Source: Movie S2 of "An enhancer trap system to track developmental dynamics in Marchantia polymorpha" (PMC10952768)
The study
The authors make a library of enhancer trap lines in the liverwort Marchantia polymorpha, in which a nuclear reporter is switched on by regulatory DNA near a random insertion site. They use lines marking particular cells or regions to follow development of gemmae (small, flat clonal propagules) and sporelings.

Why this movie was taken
It follows one live gemma of line ET239-P64, chosen as a marker of margin tissue (cells at the gemma edge), with no treatment stated. Yellow: nuclear mVenus, the enhancer trap reporter. Red: mScarlet, a constitutive membrane marker. Grey: chlorophyll autofluorescence. Single panel, with the stalk scar towards the bottom and an apical notch (meristem region) on the left and right. Large polygonal cells in the centre are rhizoid precursors; oil cells lie just inside the edge. Imaging began immediately after removal from the gemma cup (0 h) and runs to 64.2 h, in 26 frames about 2.6 h apart; elapsed time is printed at the top. Scale bar 100 µm.

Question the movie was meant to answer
Where is the marker signal as the gemma grows, does its distribution change, and how does this relate in time to changes in the shape of the thallus?

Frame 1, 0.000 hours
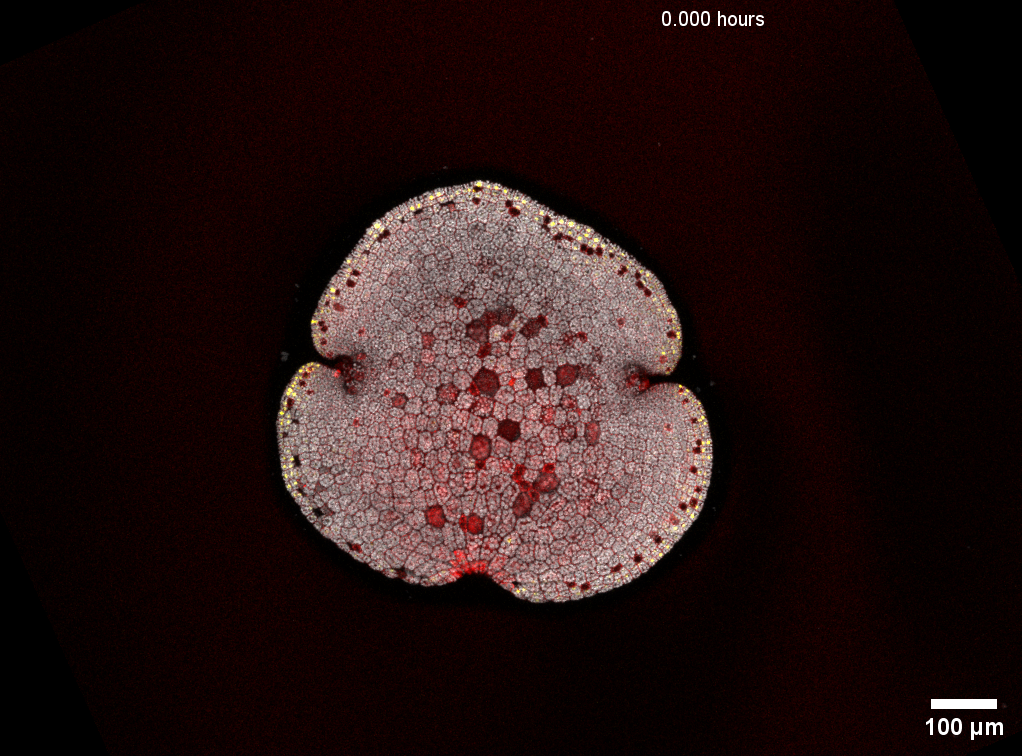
A Marchantia gemma is a ready-made plantlet, held dormant in its cup and just released, so this frame shows the pattern it built before growth resumes. In other work, dormancy inside the cup depends on inhibitory signals, including auxin and abscisic acid (PMC11231376), and light and water after release restart growth. Growth will depend on the two apical notches, where stem cells and their dividing progeny supply new tissue; the small, tightly packed cells around each notch, grading into larger cells centrally, fit that arrangement. The central rhizoid precursors, large and poor in chlorophyll, have no visible outgrowths yet, and the stalk scar marks where the gemma was attached.

The enhancer trap reports regulatory activity near its insertion site, so nuclear mVenus marks cells in a margin-like regulatory state, though fluorescent protein can persist after transcription stops. At 0 h mVenus nuclei occupy the outermost few cell rows, mostly outside the oil cells, and are nearly absent from the interior. The band is uneven: strong along the flanking lobes, broader on one apical-side shoulder, sparse near the stalk scar, and not evident in the notch depths. Margin identity therefore already exists at release. The test is whether notch-derived cells acquire it, and whether older edges keep it, as the thallus changes shape.

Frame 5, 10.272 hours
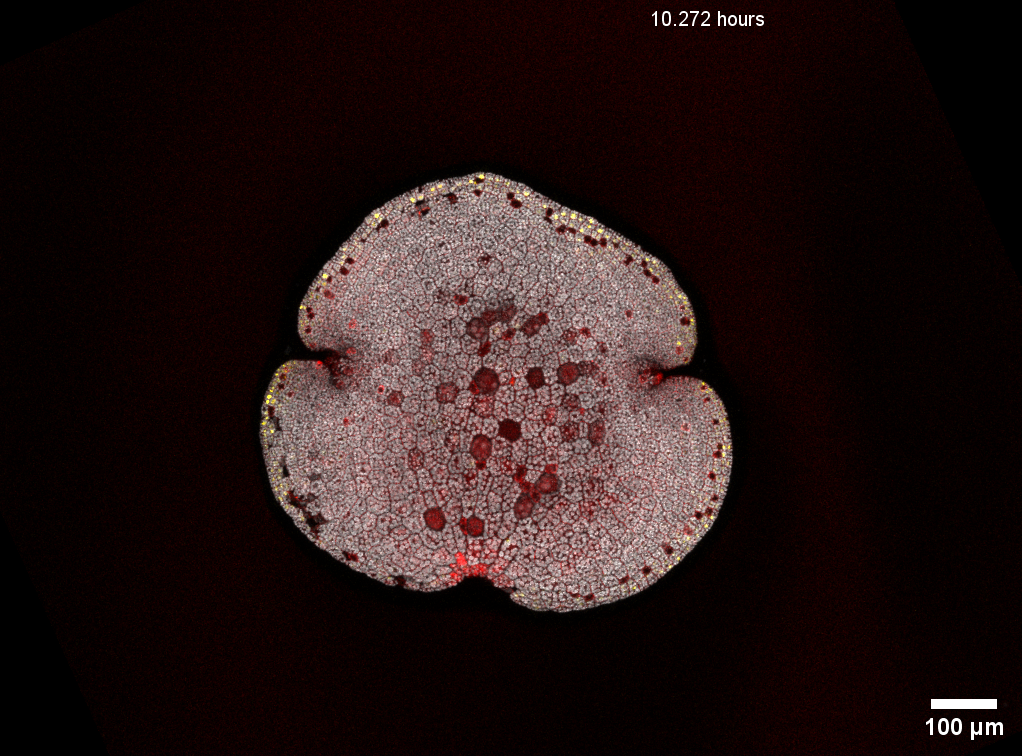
The gemma has begun to expand after a lag. Its outline is nearly unchanged through about 5 h, then widens faster, ending roughly 8% wider but only about 4% longer from apex-side edge to stalk scar. The central rhizoid precursors hardly move apart (about 1%) while the notches separate by about 9%, so growth is concentrated toward the notches and their lobes. Water uptake and wall loosening probably drive much of this, with cell division restarting alongside; individual divisions are not resolved. The rhizoid precursors still show no clear outgrowth.

The margin domain keeps its position: mVenus nuclei remain outside the oil cells, with no spread inward. Fewer nuclei are bright enough to see, and their summed signal falls by about a quarter while chlorophyll holds steady. Most of that fall comes in the first 5 h, before the outline grows, so it is more likely reporter decline, bleaching or slight defocus than thinning by expansion. The apical-side shoulder stays strong. Early shape change therefore needs no visible redistribution of the marker.

On one basal flank, a few chlorophyll-poor cells visible at release become a larger patch from 2.6 h onward and persist, perhaps from local cell damage or loss during handling.

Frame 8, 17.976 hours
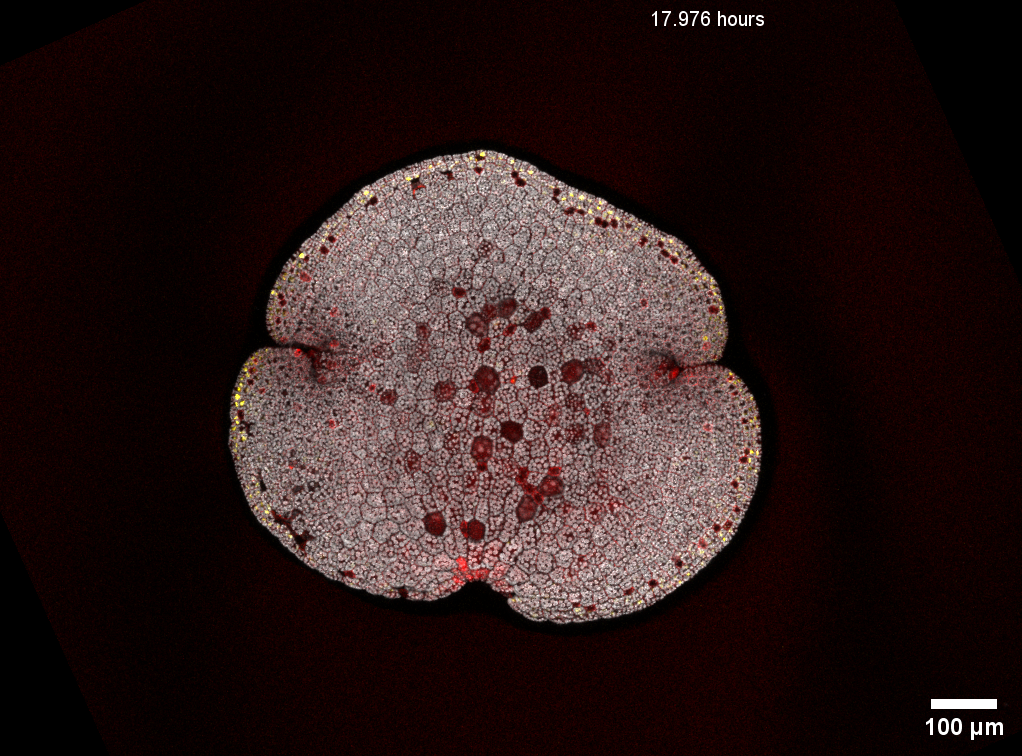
The gemma has moved into steady growth, driven mainly from its notch regions. It widens by about 13% over the interval but lengthens only about 8%. The notches move apart by roughly 11%, while the central rhizoid precursors separate only about 4% and still show no clear outgrowths. The lobes beside each notch push outward, so the notches remain recessed and the clefts deepen slightly.

From about 15 h, small cells around both notches show a regular dark, chloroplast-free spot. These are probably nuclei or cleared cytoplasm as chloroplasts rearrange; in other work chloroplast movement is absent in fresh gemmae but present after one day (PMC6710648). Preparation for division is another possibility, and a focus shift could contribute; no divisions are resolved.

The margin domain grows along with the edge. mVenus signal sinks to its lowest at about 13 h, then partly recovers at 18 h, when more small nuclei appear along the flanks, still within the outermost few rows. Renewed margin activity could explain this, but a single brighter time point cannot separate it from a change in focus, and the signal stays below its level at release. The apical-side shoulder stays strong. The chlorophyll-poor basal patch has not obviously spread.

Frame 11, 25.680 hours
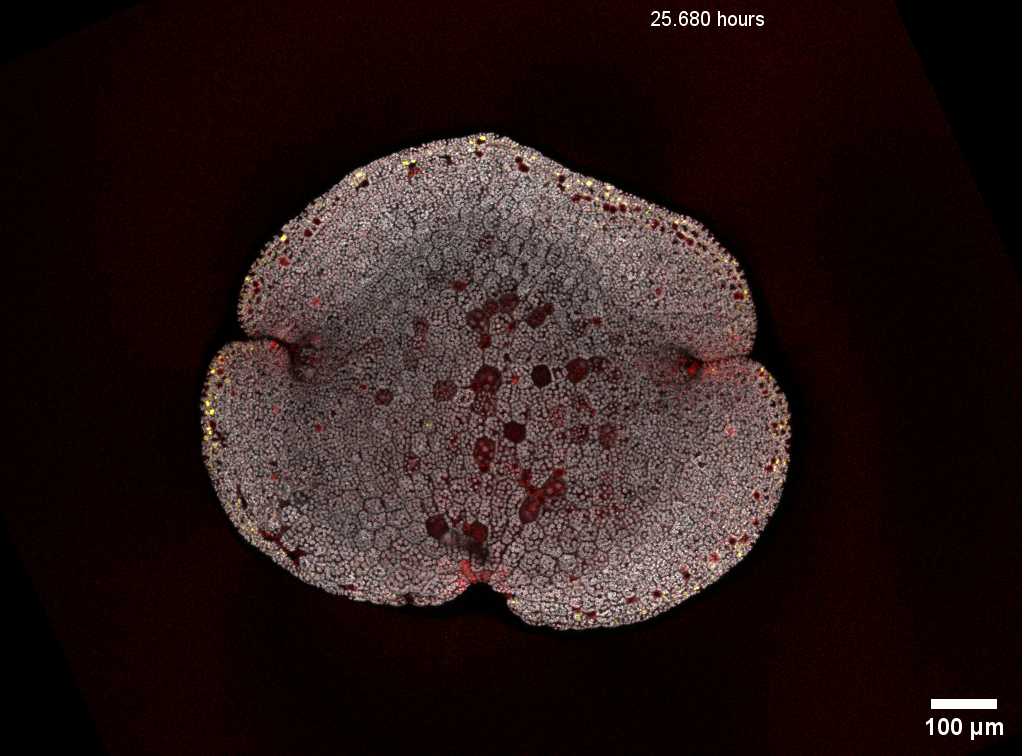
The gemma keeps growing steadily along its notch-to-notch axis, widening about 11% but lengthening only about 5%. The central rhizoid precursors separate by only about 2%, so expansion still comes mostly from the notch regions. Each lobe now projects further beyond its recessed notch, deepening the clefts, as expected if cells leaving the meristem expand and divide while the stem-cell region lags behind; in other work, growth suppression at the apex is needed to keep the notch (PMC5226888).

A basal rhizoid precursor near the stalk scar has begun tip growth. A pale protrusion about 25 µm long appears beside it at 23 h, and by 25.7 h it has become a tube of roughly 95 µm that covers and shades the chlorophyll of neighbouring cells. The other precursors remain without clear outgrowths.

Margin activity stays mostly in the outer few cell rows. Small mVenus nuclei line the growing lobes, while those on the apical-side shoulder are fewer and more spaced out. One faint mVenus nucleus appears inside the right cleft at 25.7 h, close to the notch, the first hint of marker there. Small marker-channel specks among the central cells are not convincingly nuclear and could be autofluorescence. Notch outgrowth therefore reshapes the thallus with only this hint of a change in the margin domain.

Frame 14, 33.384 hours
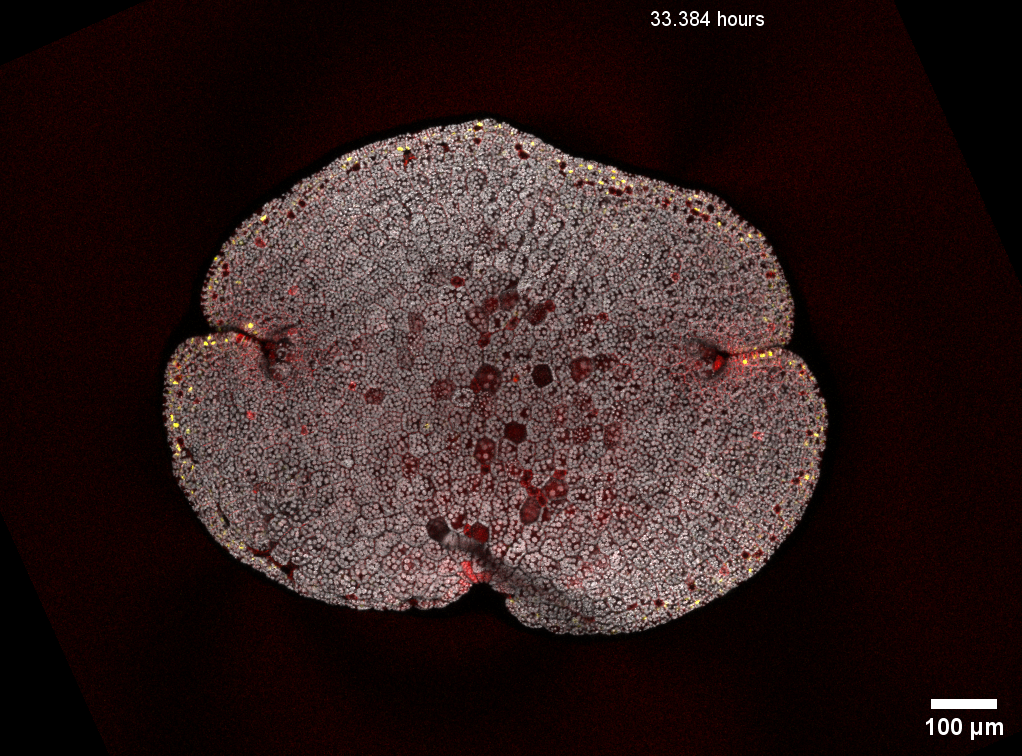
The notch meristems are now adding new margin. In the right cleft, the faint mVenus nucleus close to the notch brightens by 28 h and is joined by a short row along the basal-side wall by 33 h. In the left cleft, a bright nucleus appears on the apical-side wall at 31 h, set back behind the lip, while smaller nuclei spread along the basal-side wall. The brightest outshine many older margin nuclei, so cells leaving the meristem probably switch the enhancer on while still inside the cleft, rather than inheriting old reporter. In another movie of this line, marker in the notch forms a second, inner row of margin behind the original edge; these nuclei could be the start of such a row. The notch cores remain without clear marker.

This follows the onset of notch-driven growth, which continues: the gemma widens about 12% and lengthens about 4%, the notches separate about 13%, and the clefts deepen. Stronger mScarlet around the notches fits small, membrane-rich cells, though tissue folding could contribute; the brightest bodies could be slime papillae, which flank the apical cell in gemmae (PMC11634034). Older edge keeps a thin, patchy band.

The rhizoid extends across the basal flank at very roughly 30 µm per hour, as expected for tip growth.

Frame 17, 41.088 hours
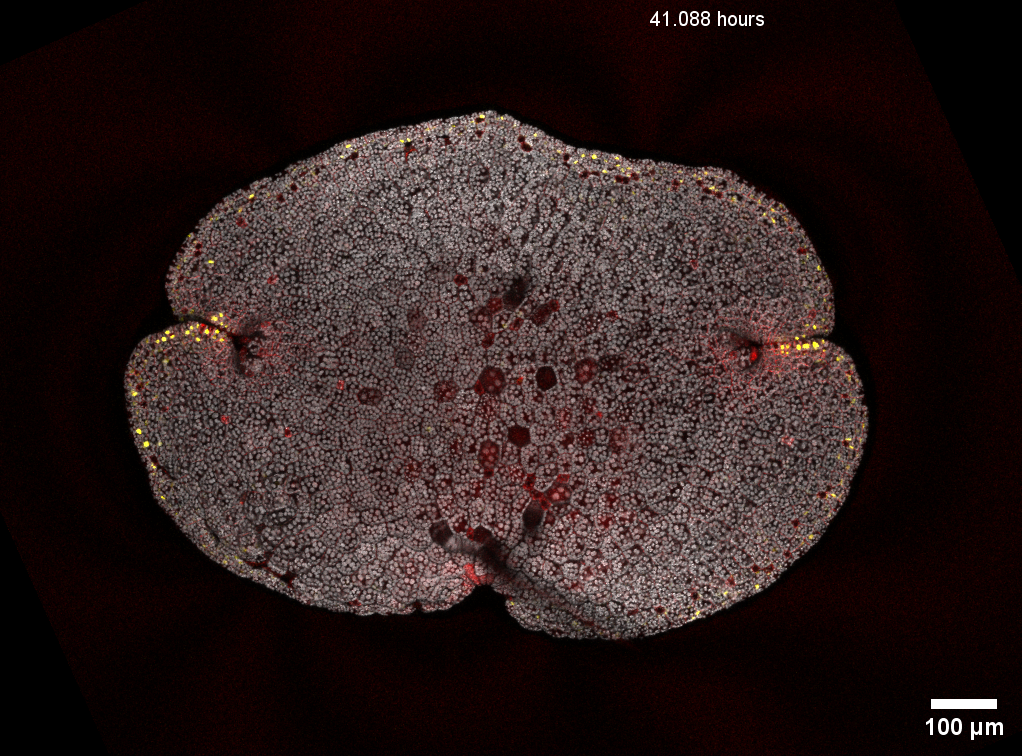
The notch meristems now feed new margin steadily, with both clefts becoming the strongest marker regions. In the right cleft, the short mVenus row gains nuclei and brightens, becoming two deep near the notch, and by 38–41 h nuclei also mark the facing, apical-side wall. The left cleft gains a row on its basal-side wall and a tight, bright cluster on its apical-side wall. That cluster lies behind a dim, out-of-focus lip carrying fainter nuclei, so two marked edges probably lie at different depths there, as when the thallus begins to split through its thickness and a second margin row forms. On the right, marker begins about 35–50 µm from the notch core even as the notch moves outward, suggesting that displaced meristem derivatives repeatedly acquire margin activity, although lineages cannot be traced. The apical-side shoulder keeps about the same number and brightness of nuclei, so older margin is not visibly switching off.

Growth stays directional: the gemma widens about 12% but lengthens only about 2%, and the notches separate about 14% while central precursors separate about 1%. Lobes still outpace the notches slightly, deepening the clefts.

More rhizoids start: two further precursors toward the stalk scar darken and begin to elongate by 38 h, and a central apical-side one casts shade by 38–41 h. The first rhizoid now emerges beyond the basal margin.

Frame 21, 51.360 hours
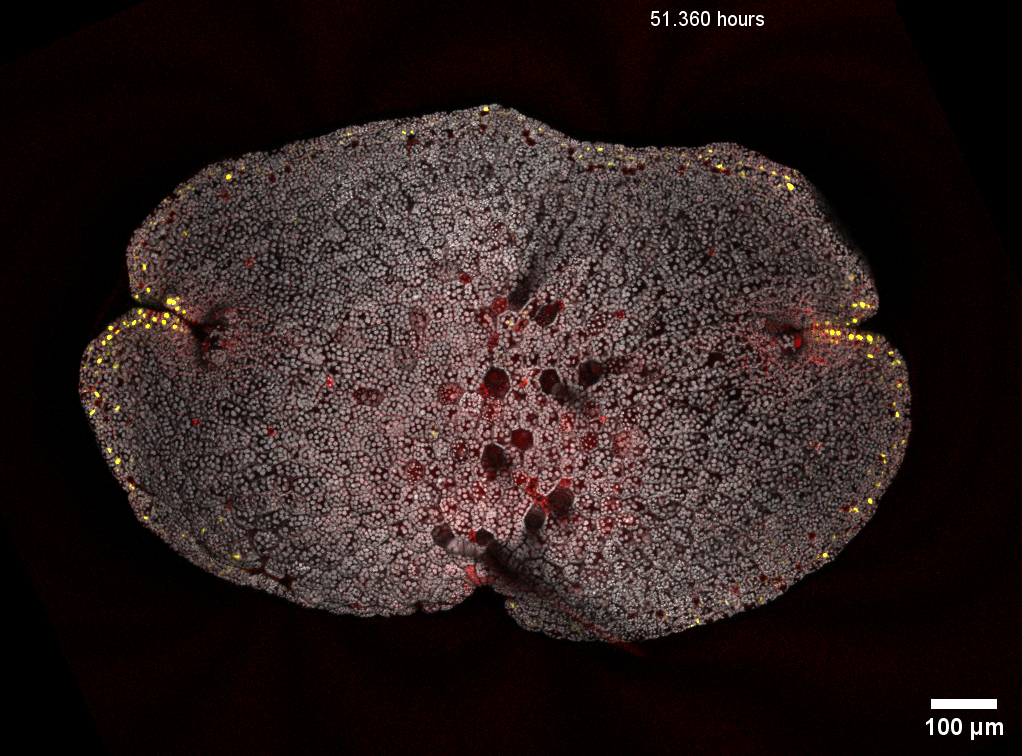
The notch meristems keep laying down margin, and the mVenus domain now reaches from inside the clefts around their lips onto the lobes. In the right cleft, the basal-side row stays bright and partly double, and the apical-side wall gains strong nuclei at its lip from about 46 h. In the left cleft, the apical-side cluster seen earlier persists while a second row fills in along the basal-side wall. This supports renewed enhancer activity in meristem derivatives on both sides of each notch, with some probably carried outward as the edge grows. The bright left apical-side cluster still sits behind a dimmer, defocused edge with faint nuclei, which strengthens the case for two margin layers separating in depth. Older margin stays patchy, and the shoulder still has bright nuclei; the stretch approaching the right notch bends out of focus from about 49 h.

A few mVenus nuclei also lie well inside the edge, most clearly beside the damaged basal flank from about 46 h. Wound-linked activation is possible, but a few cells cannot establish it.

The gemma widens about 12% but lengthens only about 2%. The notches separate about 15%, while the clefts barely deepen, so meristem advance now nearly matches lobe growth.

Rhizoid emergence spreads through the centre: one precursor shows a pale protrusion from about 44 h, and neighbours soon darken.

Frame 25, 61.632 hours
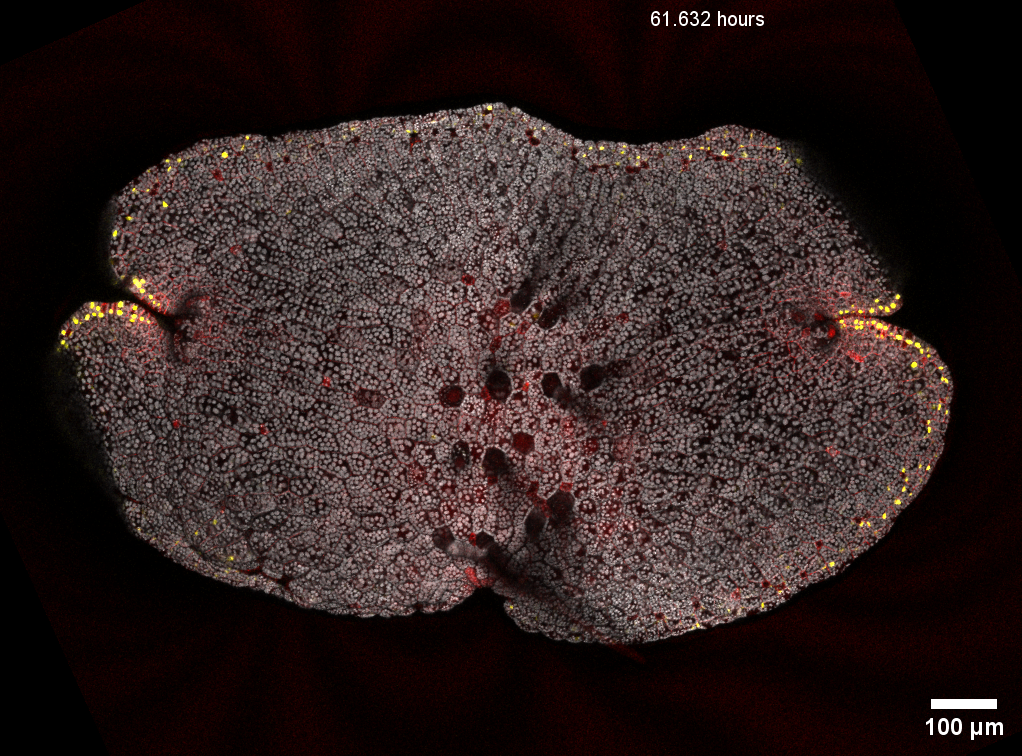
The notch meristems keep producing margin, and marked edge now lines both walls of the right cleft. Its apical-side wall fills from scattered nuclei to a nearly continuous row by 61.6 h, while the basal-side wall carries bright mVenus nuclei, partly two rows deep, around the lip and onto the lobe. The left cleft is similarly strong, with a double row on its basal-side wall and a bright row on its apical-side wall. Marker still starts just outside each notch core, now closer on the right, which supports repeated enhancer activation in displaced derivatives.

The gemma widens only about 8% and lengthens under 1%, while the notches separate about 10%. Outline growth looks slower, but the thallus is leaving a single plane: the left basal flank blurs from about 54 h, and the blur on the right apical-side flank spreads. These older edges, with faint defocused mVenus, now lie at another depth from the sharp new rows beside the notches. Curling, a split of the thallus through its thickness, or both would do this, so missing nuclei there cannot be read as lost margin identity. The clefts barely deepen.

More central rhizoid precursors darken, and shade streaks lengthen toward the apical-side shoulder, consistent with further rhizoid outgrowth over the imaged face of the thallus, since the rhizoids cover and shade the cells they cross.

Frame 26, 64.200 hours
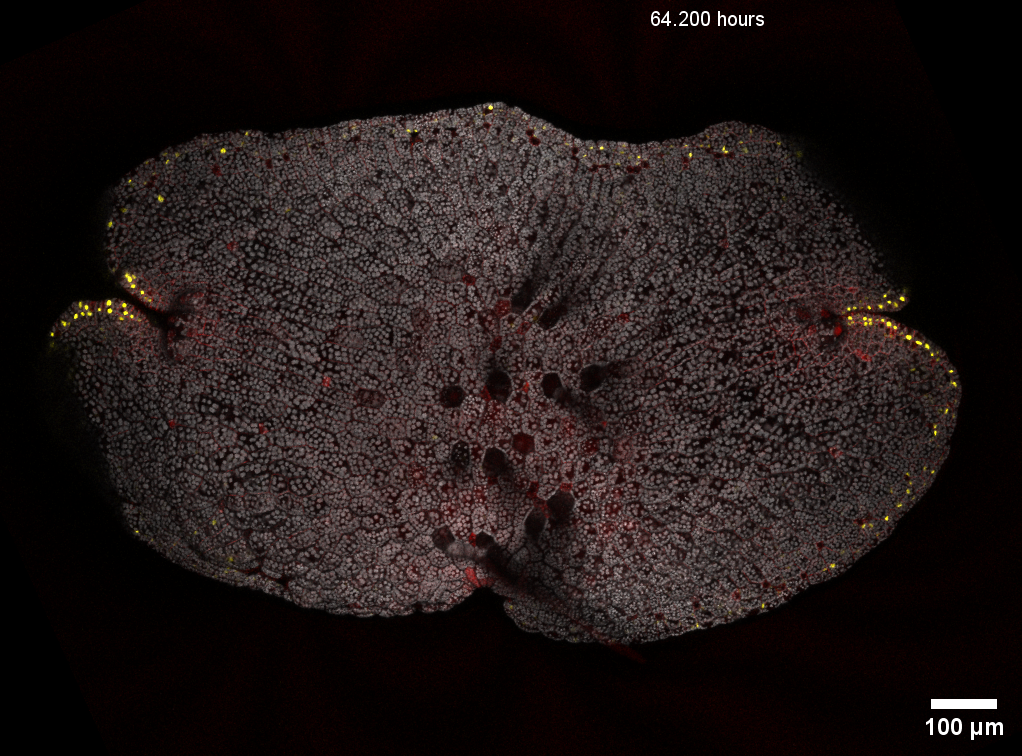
The gemma keeps growing along its notch-to-notch axis at about the recent pace. It widens by 1–2% in 2.6 h with no measurable lengthening, and the notches separate about 2% while the central rhizoid precursors hold their positions. The clefts barely deepen, so lobes and meristems advance together, and no new rhizoid is clear.

The margin domain keeps its arrangement: mVenus nuclei line both walls of each cleft, start just outside the notch core and continue around the lips onto the lobes, with a sparse band on older edge. Their dimming is not evidence of enhancer decline, because chlorophyll and mScarlet dim together across the thallus.

Over the whole movie, margin activity stays essentially peripheral, apart from a few isolated nuclei further in, but its strongest expression shifts to new edge beside the notches, where a second row probably forms as the older edge leaves the focal plane. Directional growth starts first, by about 8–10 h; activation inside the clefts follows, faint at 25.7 h and clear from 28 h, before the older edge visibly separates in depth. The marker therefore probably follows new edge formation, though timing alone cannot show cause.

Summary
A Marchantia gemma is a prebuilt plantlet that grows mainly from two apical notches, whose meristems add cells to the flanking lobes. At 0 h, mVenus already marked the outermost few cell rows. After about 5 h with little visible change, the gemma widened faster than it lengthened. By 64.2 h it was about twice as wide (roughly 670 to 1,380 µm) but only about 1.3 times as long, and the notches lay more than twice as far apart. Lobes outpaced the notches until about 41 h, forming deep clefts; afterwards the clefts barely deepened. Summed mVenus fell by about a quarter in the first 10 h. A faint nucleus appeared inside the right cleft at 25.7 h; bright ones followed from about 28–31 h in both clefts, then extended along both walls and around the lips, partly as a double row. On a tracked stretch of older shoulder, nuclei became about half as dense without dimming individually, more like dilution by growth than switching off. Cells displaced from the meristem probably activate the enhancer as they become edge. From about 41 h, bright new nuclei beside the left notch lay behind a dimmer, defocused marked edge, and older flanks left focus from about 49–54 h, so a second margin layer was probably separating in depth. A first rhizoid emerged at about 23 h and passed the basal margin by 41 h; more precursors followed from about 38–44 h. Divisions and lineages were not resolved.

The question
The movie answers this partly. Location is clear: the signal stays essentially in the margin, without a sustained spread into the interior (0–64.2 h), apart from a few isolated nuclei, some beside a damaged flank. Its distribution along the margin changes, from an uneven band around most of the lobes (0, 18 h) to strongest expression on cleft walls and lips beside the notches (33, 51, 64.2 h), with sparse older edge and marker-free notch cores. Notch-driven widening begins by about 8–10 h, before cleft activation (faint at 25.7 h, clear at 28–31 h), so the new signal follows the first shape change. It precedes the later change in depth, visible from about 41 h, which fits another movie of this line where an inner margin row appears before the thallus splits through its thickness. A single view cannot separate splitting from curling. Causation, lineage and true loss from older edge remain unresolved, because fluorescent protein persists and late defocus hides some flanks.

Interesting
1. A marker-free gap of a few tens of micrometres separates each notch core from the first mVenus nuclei, even as notches move; beside the right notch it was about 35–50 µm until 46 h and narrower later. Meristem signals could suppress margin identity, or reporter maturation could delay detection. The gap is fairly certain, its cause is not. Laser-ablate the notch and image a destabilised reporter with lineage tracking.

2. Rhizoid outgrowth is staggered, starting beside the stalk scar, with other precursors about 15 h or more later. Precursors may differ in age, auxin response or wounding at detachment. Order is moderately certain in this one gemma, since rhizoids grow partly out of focus. Compare many gemmae using auxin reporters, local auxin treatment and wounding.

3. The new marker may mark a second thallus edge rather than an extension of the first. In other work, gemma meristems become thicker and dorsoventrally asymmetric over the first days (PMC11634034), so a second edge at another depth would fit. Confidence is moderate at the left notch, where sharp and defocused marked edges coexist, and low at the right. Test with depth-resolved imaging and a dorsal identity reporter in this line.

